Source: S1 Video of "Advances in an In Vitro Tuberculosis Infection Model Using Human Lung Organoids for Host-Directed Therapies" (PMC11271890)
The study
The authors grow three-dimensional lung organoids from human pluripotent stem cells (H9 line), add human macrophages and Mycobacterium tuberculosis, and use the cultures to test anti-tuberculosis drugs and host-directed treatments.

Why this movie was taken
It illustrates the micro-injection method. Organoids (50-60 days of differentiation) sit in Matrigel mixed with medium. The material for injection is macrophages derived from the THP-1 monocyte line (GFP-labelled) and M. tuberculosis H37Rv (RFP-labelled), planned at about one macrophage and one bacterium per organoid cell. The view is a single panel that looks like greyscale transmitted light, with no separate fluorescence channel apparent, so the labels probably cannot be told apart. The rounded objects are taken to be organoids and the thin tapered object from the right the injection needle; neither is labelled. The field shifts between the first and last frames. No clock or scale bar is seen in those frames; frame interval and playback speed are not stated.

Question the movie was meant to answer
How is the micro-injection carried out, and what can be seen in the organoids while it is done?

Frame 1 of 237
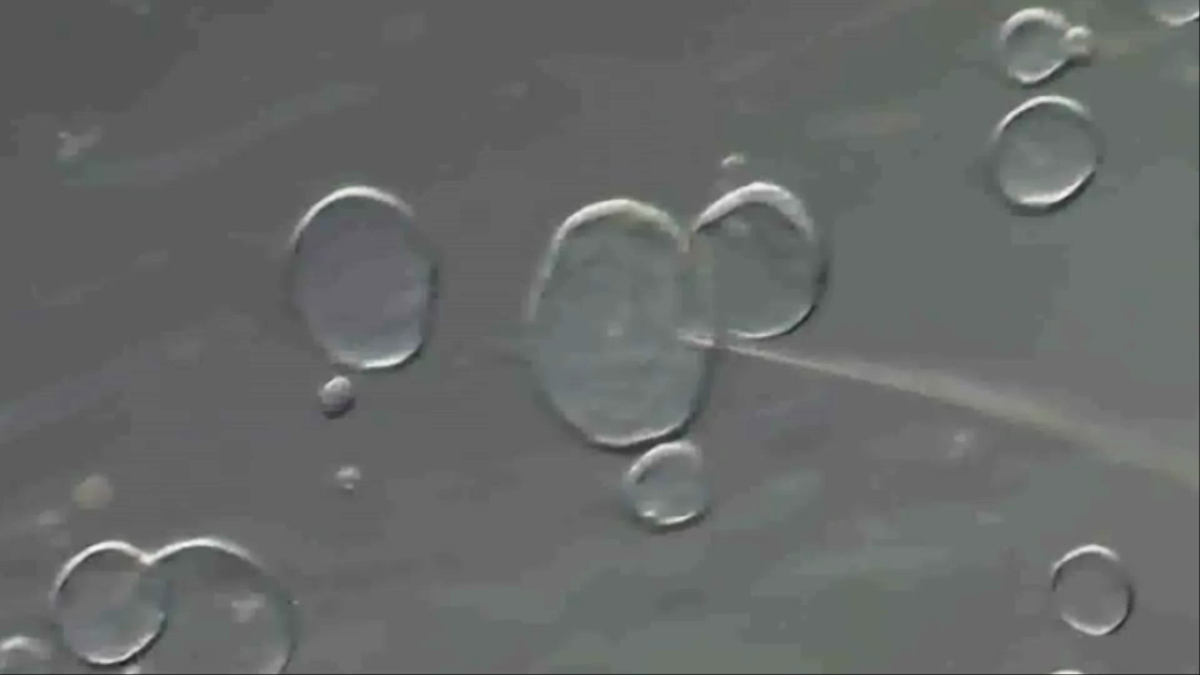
The organoids here are hollow spheres of human lung epithelium, grown from stem cells and held in Matrigel. In organoids embedded like this, epithelial cells generally rest their basal side on the matrix and face their apical side inward. Tight junctions seal the sheet, and ion transport draws water into the lumen, so the wall is kept under gentle pressure. That makes the interior a stand-in for the airspace, where inhaled M. tuberculosis first meets macrophages. Bacteria added to the medium would meet the basal side and the gel first, so the needle is meant to carry THP-1 macrophages and bacteria across the wall. The movie can test whether the epithelium tolerates this puncture and holds what it receives, but not infection itself, which develops over hours to days.

At this moment the organoids look intact and inflated: each has a smooth, continuous, thin rim around a largely clear interior, and sizes vary widely, as expected of cysts growing independently. The needle tip has reached the side wall of the largest organoid, beside an abutting or overlapping neighbour, and appears to lie just inside its outline. Overlap in depth could give the same view, so penetration is only probable. No stream of injected cells is visible, and the organoid has not collapsed.

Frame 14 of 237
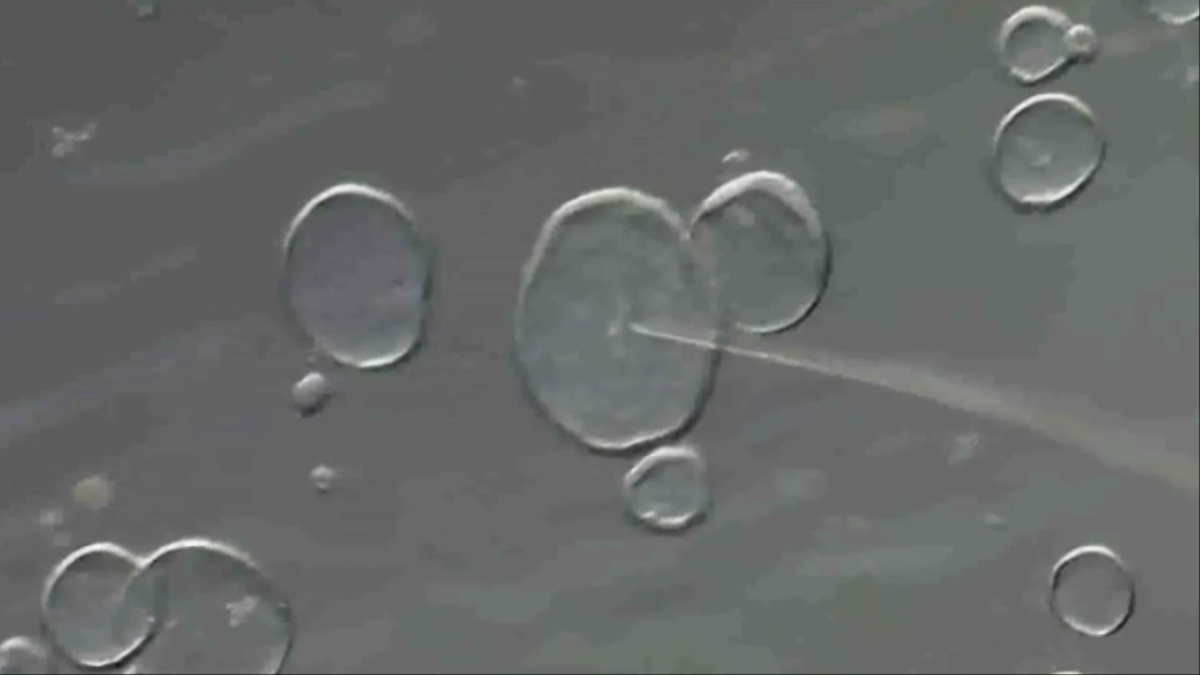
The punctured epithelium is holding the needle and probably accepting fluid. The tip has moved from the side wall to near the organoid's centre, and the entry side neither caves in nor folds. Over the same interval this organoid grows gradually by about 6–7% in both width and length, while the separate organoid on the far side from the needle barely changes size and the abutting neighbour lengthens by about 4%. Strongest swelling in the targeted cyst makes penetration more likely than overlap in depth. Injected fluid probably raises luminal pressure and stretches the wall; in intestinal organoids, dye injected into the lumen visibly expands the organoid as it arrives [PMC13252844]. Active ion and water transport would usually inflate a cyst much more slowly. The swelling also keeps step with the needle's advance, so refocusing, or the needle pressing the cyst flatter, could account for part of it.

The rim stays continuous, with no visible collapse, so any leak around the needle must be small. Small bodies on the far side shift away more than twice as far as the organoid's far wall, so the needle is probably pushing or dragging the soft gel too. The speck near the tip was already present before the needle reached it, so it cannot be taken as delivered macrophages or bacteria.

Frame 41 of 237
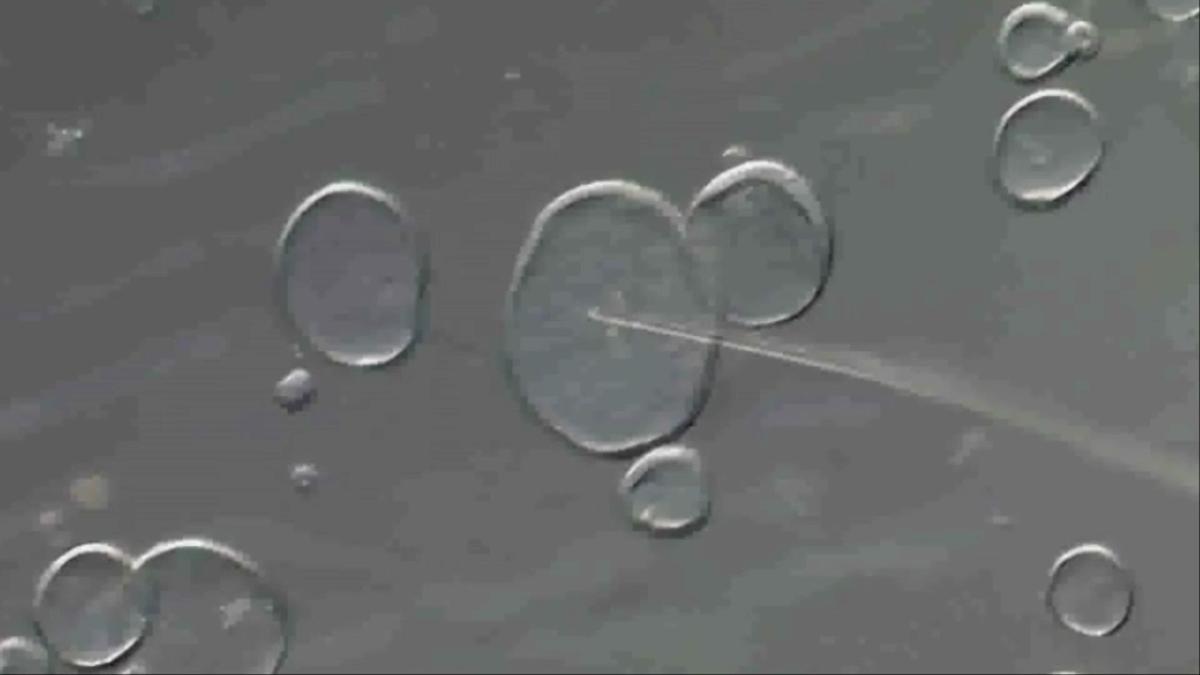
The injected organoid keeps swelling, but more slowly: it gains only about 4–5% in width and length, while its overlapping neighbour and the separate far-side organoid hardly change size. Continued luminal filling remains the likeliest cause, with the epithelium and surrounding gel resisting further stretch. A slower injection or a small leak could also explain the slowing. The needle slides past the centre toward the far wall, yet the entry side neither dimples nor tears visibly, so the epithelium seems to accommodate the moving shaft.

The pre-existing speck is not pushed along as the tip passes it, so it probably lies at another depth or clings to the wall. Small bodies on the far side shift outward more than the organoid's far wall does; expansion alone therefore seems insufficient, and the advancing needle probably drags or pushes the soft matrix too. No plume of macrophages or bacteria is resolved, so cell delivery remains unconfirmed.

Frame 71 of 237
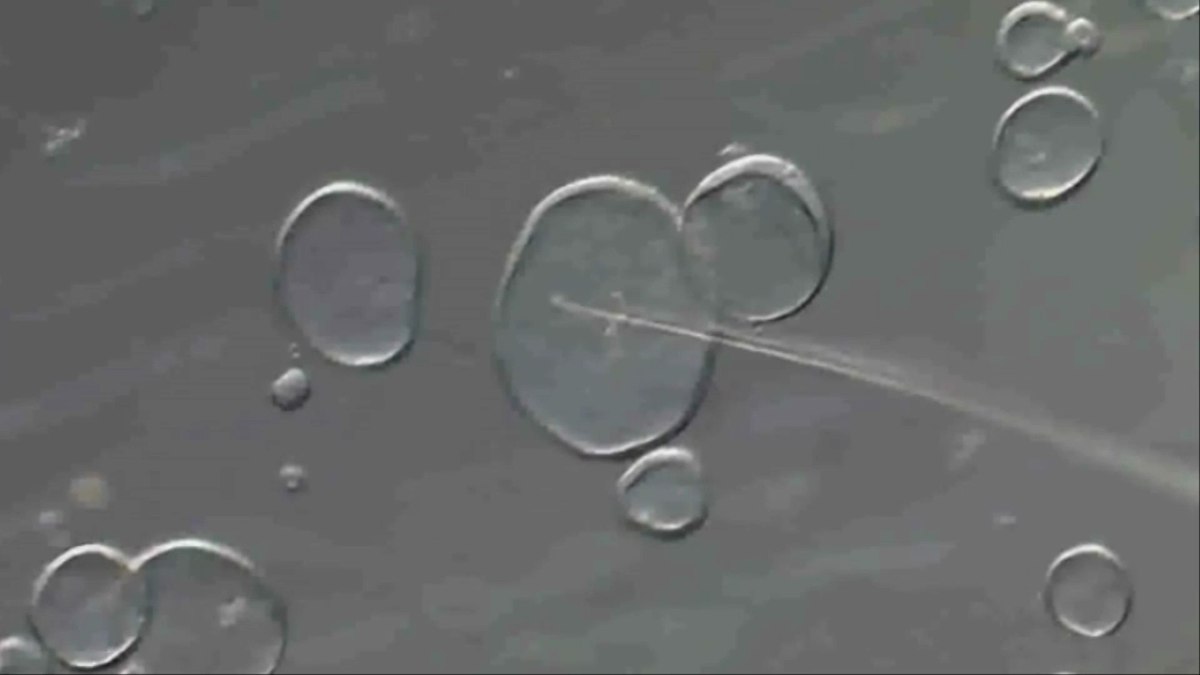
The punctured organoid is still swelling, but more slowly again: its width and length each grow by only about 2–3% over an interval as long as the last, in which they gained 4–5%. The enlarged shape is held, so the epithelium is neither collapsing nor visibly losing its contents. Either less fluid is now entering, or inflow is increasingly opposed by wall tension, gel resistance and a small leak; the movie cannot separate these.

Much of the visible change is mechanical. The tip advances steadily toward the far wall without reaching it, and the entry side shifts slightly the same way, as if the shaft drags the whole cyst. The small bodies beyond the far wall move outward too, one somewhat less and the other somewhat more than that wall, and the neighbouring far-side organoid's facing wall yields slightly, consistent with soft gel passing on the push.

The old speck stays in place as the shaft slides by, and no cells appear at the tip, so delivery remains unproven.

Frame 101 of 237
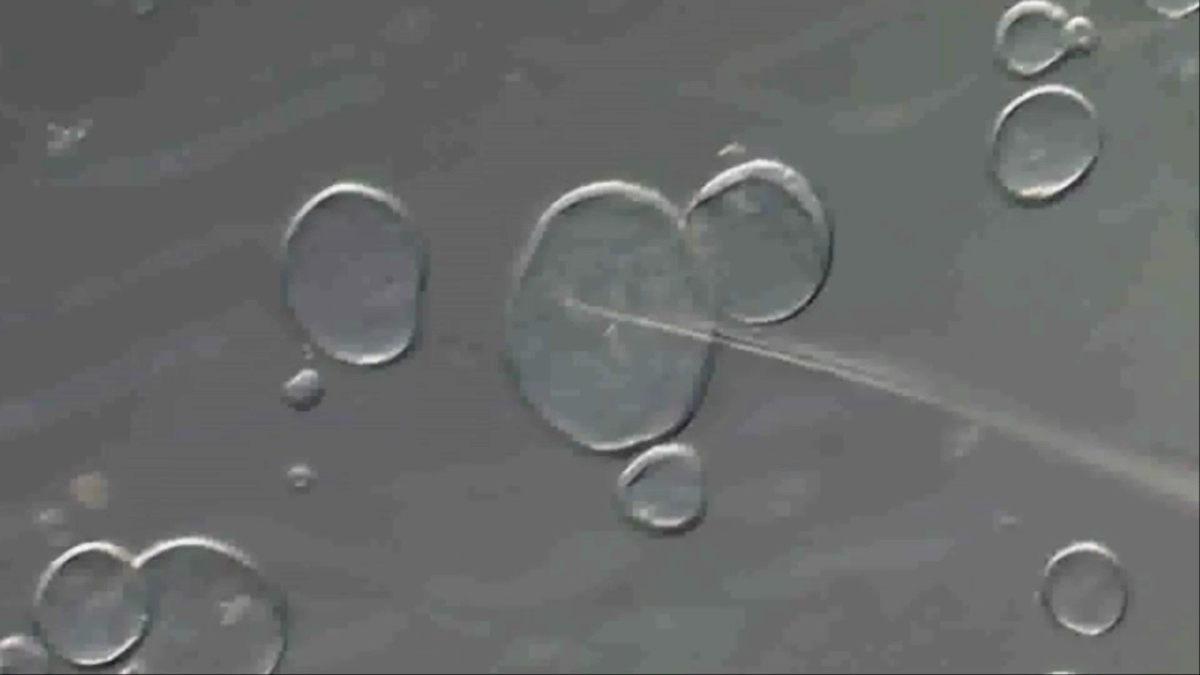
The injected organoid now loses a little of its volume, the first reversal so far. The needle tip first creeps farther toward the far wall while the organoid keeps its size. Late in the interval the tip pulls back, and the cyst becomes roughly 4–5% narrower and shorter. The far wall follows the retreating tip, but the needle-side edge hardly moves, so this is shrinkage rather than the whole cyst being dragged.

Fluid probably escapes around the shaft or back into the needle as the stretched epithelium and gel recoil. Refocusing or release of the needle's push could explain part of it. The far-side organoid and small bodies shift back toward the injected cyst without obvious size change, as expected if the compressed gel relaxes.

The rim remains continuous and most of the swelling persists, so any leak is partial. The old speck stays behind as the tip withdraws, and no cells are seen leaving it.

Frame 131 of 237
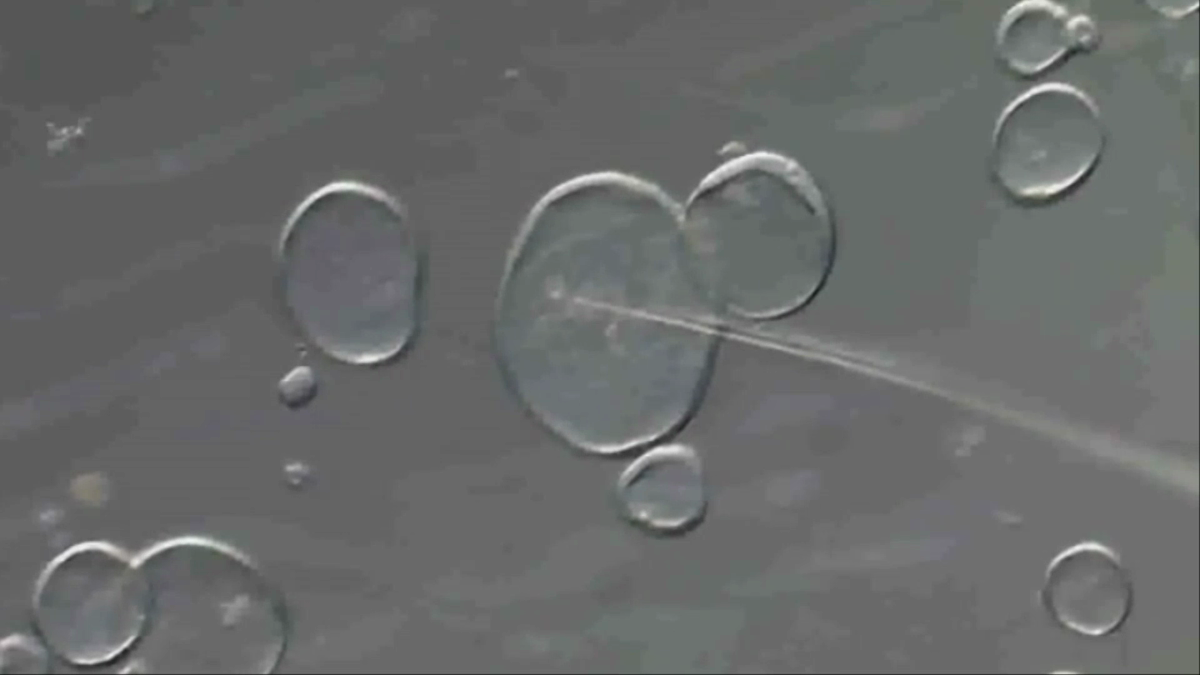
The injected organoid is now probably receiving particles as well as fluid, the first visible sign of delivery. At first the cyst goes on shrinking, by another 2–4% in width and 1–2% in length, as the tip finishes its retreat. Then, from about frame 113, a bright point appears at the needle tip and grows into a loose granular cluster around and just beyond it, with a faint streak trailing away into the lumen. The grains were not there before and are separate from the old speck. They could be THP-1 macrophages, or clumps of M. tuberculosis, whose waxy envelope makes bacilli stick together; without the labels, debris is also possible.

As the grains appear, the organoid swells again, by about 6–7% in width and 5% in length, and regains roughly the size it had before the retreat. Injected volume is a likely cause, because the cyst lengthens across the needle's path as well as along it. Needle push is not excluded: the tip, or the bright point at it, moves back toward the far wall over the same frames before coming to rest. The far-side organoid and small bodies shift outward a little less than the far wall, as soft gel would yield.

The rim remains continuous, so the punctured epithelium still stretches and largely retains its contents. Most grains stay near the tip, suggesting gentle flow or clumping.

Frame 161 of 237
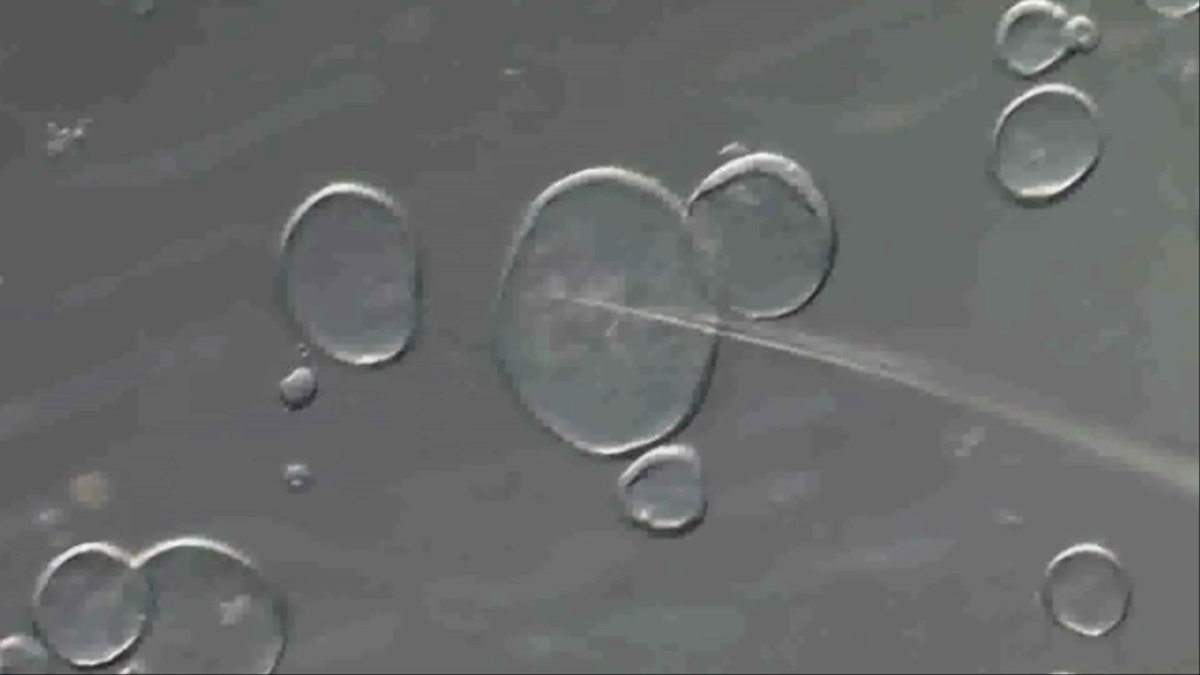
The injected organoid now fills slowly while the delivered material spreads through the lumen. The grains no longer form only a compact cluster beyond the tip: a faint, patchy cloud builds gradually around it and extends back above the shaft toward the middle of the cyst. With the needle almost still, gentle outflow that turns back from the far wall probably carries the particles, with some moving at other depths. Cells as large as macrophages would diffuse far too slowly to spread like this unaided.

The cyst gains about 1–2% in width and 2–3% in length. The steps are small but steady, and neither the abutting neighbour nor the far-side organoid grows, so a slow net inflow is likely. Because the needle and the surrounding gel hardly move, this is better evidence for injected fluid than the swelling seen while the needle was advancing. The rim stays continuous and no cloud appears in the gel outside, suggesting that the epithelium retains most of its contents.

Macrophages, bacterial clumps and debris still cannot be told apart. The bright point at the tip fades only at the end, when image compression blurs fine detail, so this does not show that delivery has stopped.

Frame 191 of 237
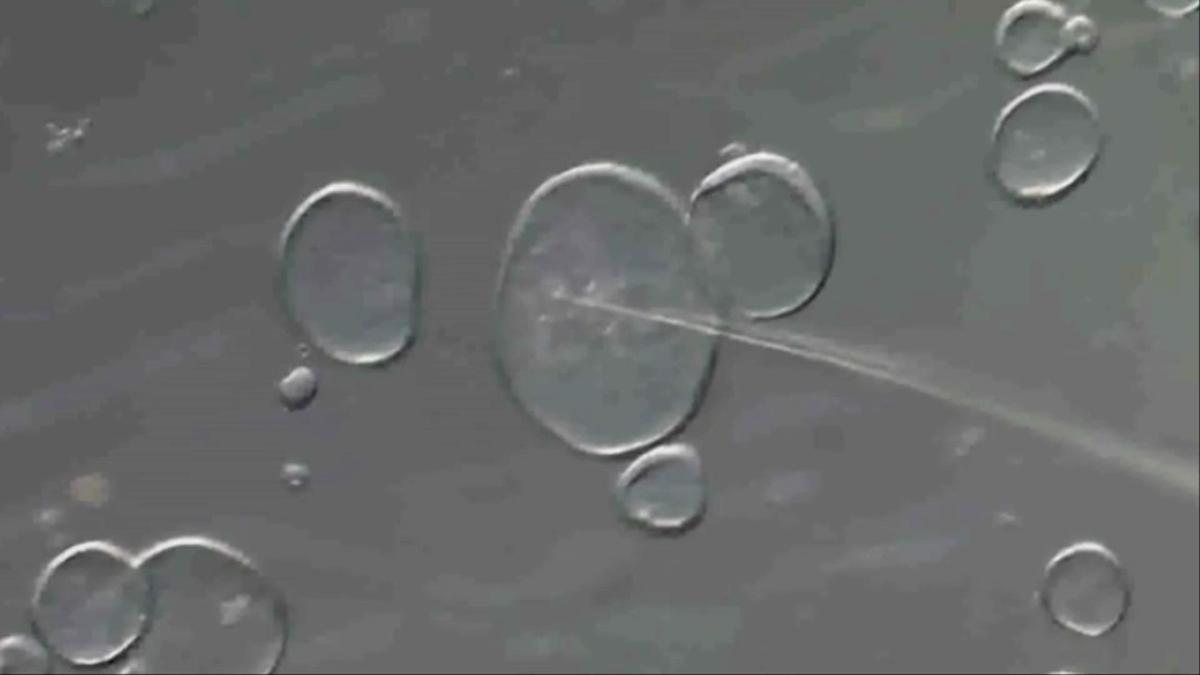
The injected organoid is still receiving a little material. It gains another 1.5–2% in width and length, continuing the slow rise, while the needle, neighbouring organoids and small bodies stay almost still. Net inflow is therefore probably small but not zero, with wall tension and gel resistance balancing most of it.

The delivered particles form a loose scatter of distinct grains around the tip, with a fainter haze beyond. The zone just above the tip goes on getting brighter and grainier, while the lumens of the other organoids do not change, so more particles are probably accumulating there. Their outlines also sharpen abruptly midway as image compression clears, so that single step is not a new burst.

The rim stays continuous and no particles appear in the gel, so the epithelium is containing what it received. Whether the grains are macrophages, bacterial clumps or debris remains unresolved, and neither attachment nor uptake can be judged.

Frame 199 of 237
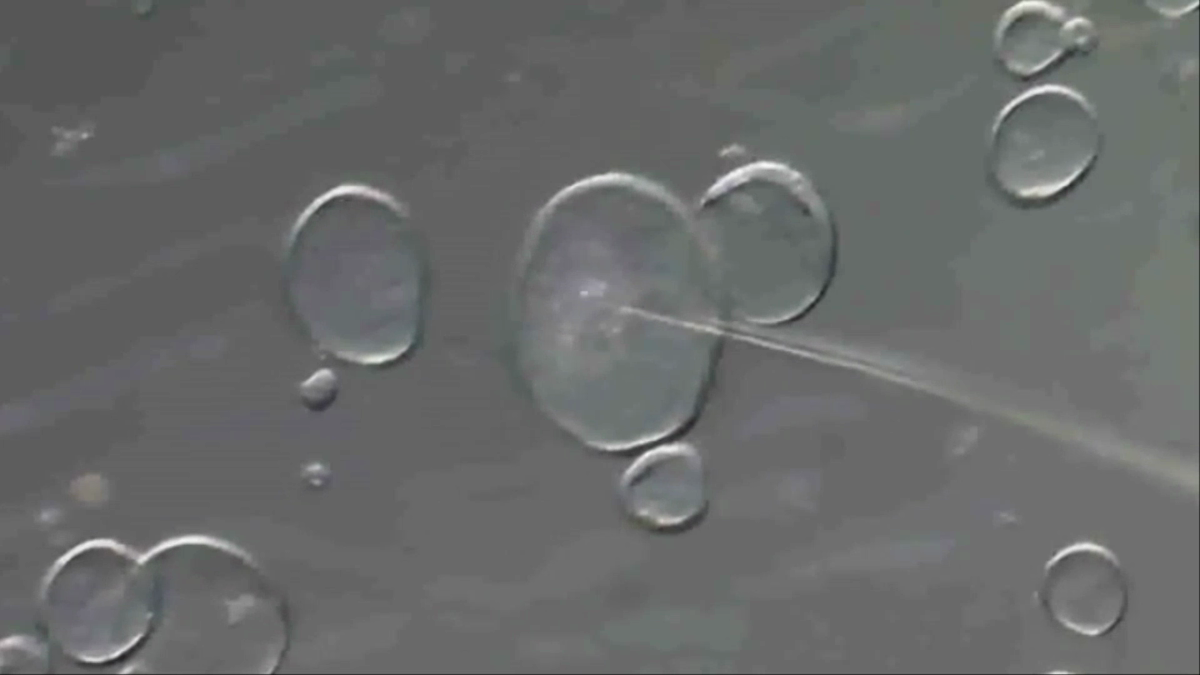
The injected organoid loses part of its added volume as the needle starts to withdraw, but keeps its delivered particles. The tip creeps back at first, then retreats quickly toward the middle of the lumen; the cyst narrows and shortens by about 5% each, mostly during the fast pull. The far wall moves inward while the needle-side edge shifts only slightly toward the needle, as in the earlier withdrawal. Stretched epithelium and gel are probably recoiling, with fluid escaping around the shaft or back into the needle, although release of needle drag may explain part of the narrowing.

The small bodies beyond the far wall return somewhat farther than that wall does, and the far-side organoid shifts less without shrinking, which fits gel relaxing or being drawn along by the shaft.

The grains stay beyond the retreating tip, with one bright clump near its former place, so at least some material is free of the needle. The far rim looks softer, probably from blur; no collapse or particle escape is visible. The grains' identity remains unresolved.

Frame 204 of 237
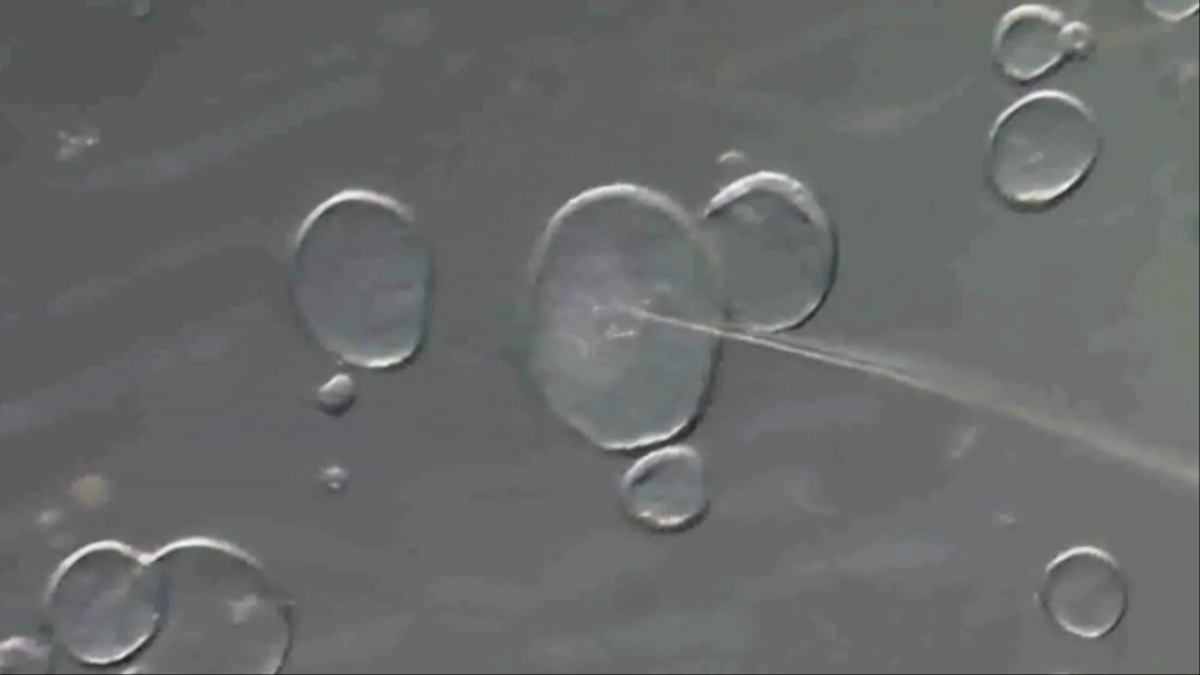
The injected organoid keeps deflating while the needle barely withdraws. It narrows by about 3–5% and shortens by about 4%; the narrowing is fastest at the start, while the shortening runs steadily. The far wall again comes inward and the needle-side edge shifts about half as far toward the needle, so the cyst is partly shrinking and partly being carried that way. The stretched epithelium is probably recoiling and pushing fluid out around the shaft or back into the needle. Since the tip retreats only slightly, a quick release of needle drag is less able to explain this part, though delayed relaxation of the gel could contribute.

The small bodies beyond the far wall follow it inward, moving nearly twice as far as it does, and the far-side organoid shifts less at nearly constant size, so the matrix is still springing back.

The grains remain in the lumen. Some move slightly toward the needle side, as the shrinking cyst or outflow would carry them. The bright clump dims while grains below the tip sharpen, which could mean dispersal, tumbling or a small focus change rather than loss. The outline stays closed, and no particles are seen in the gel.

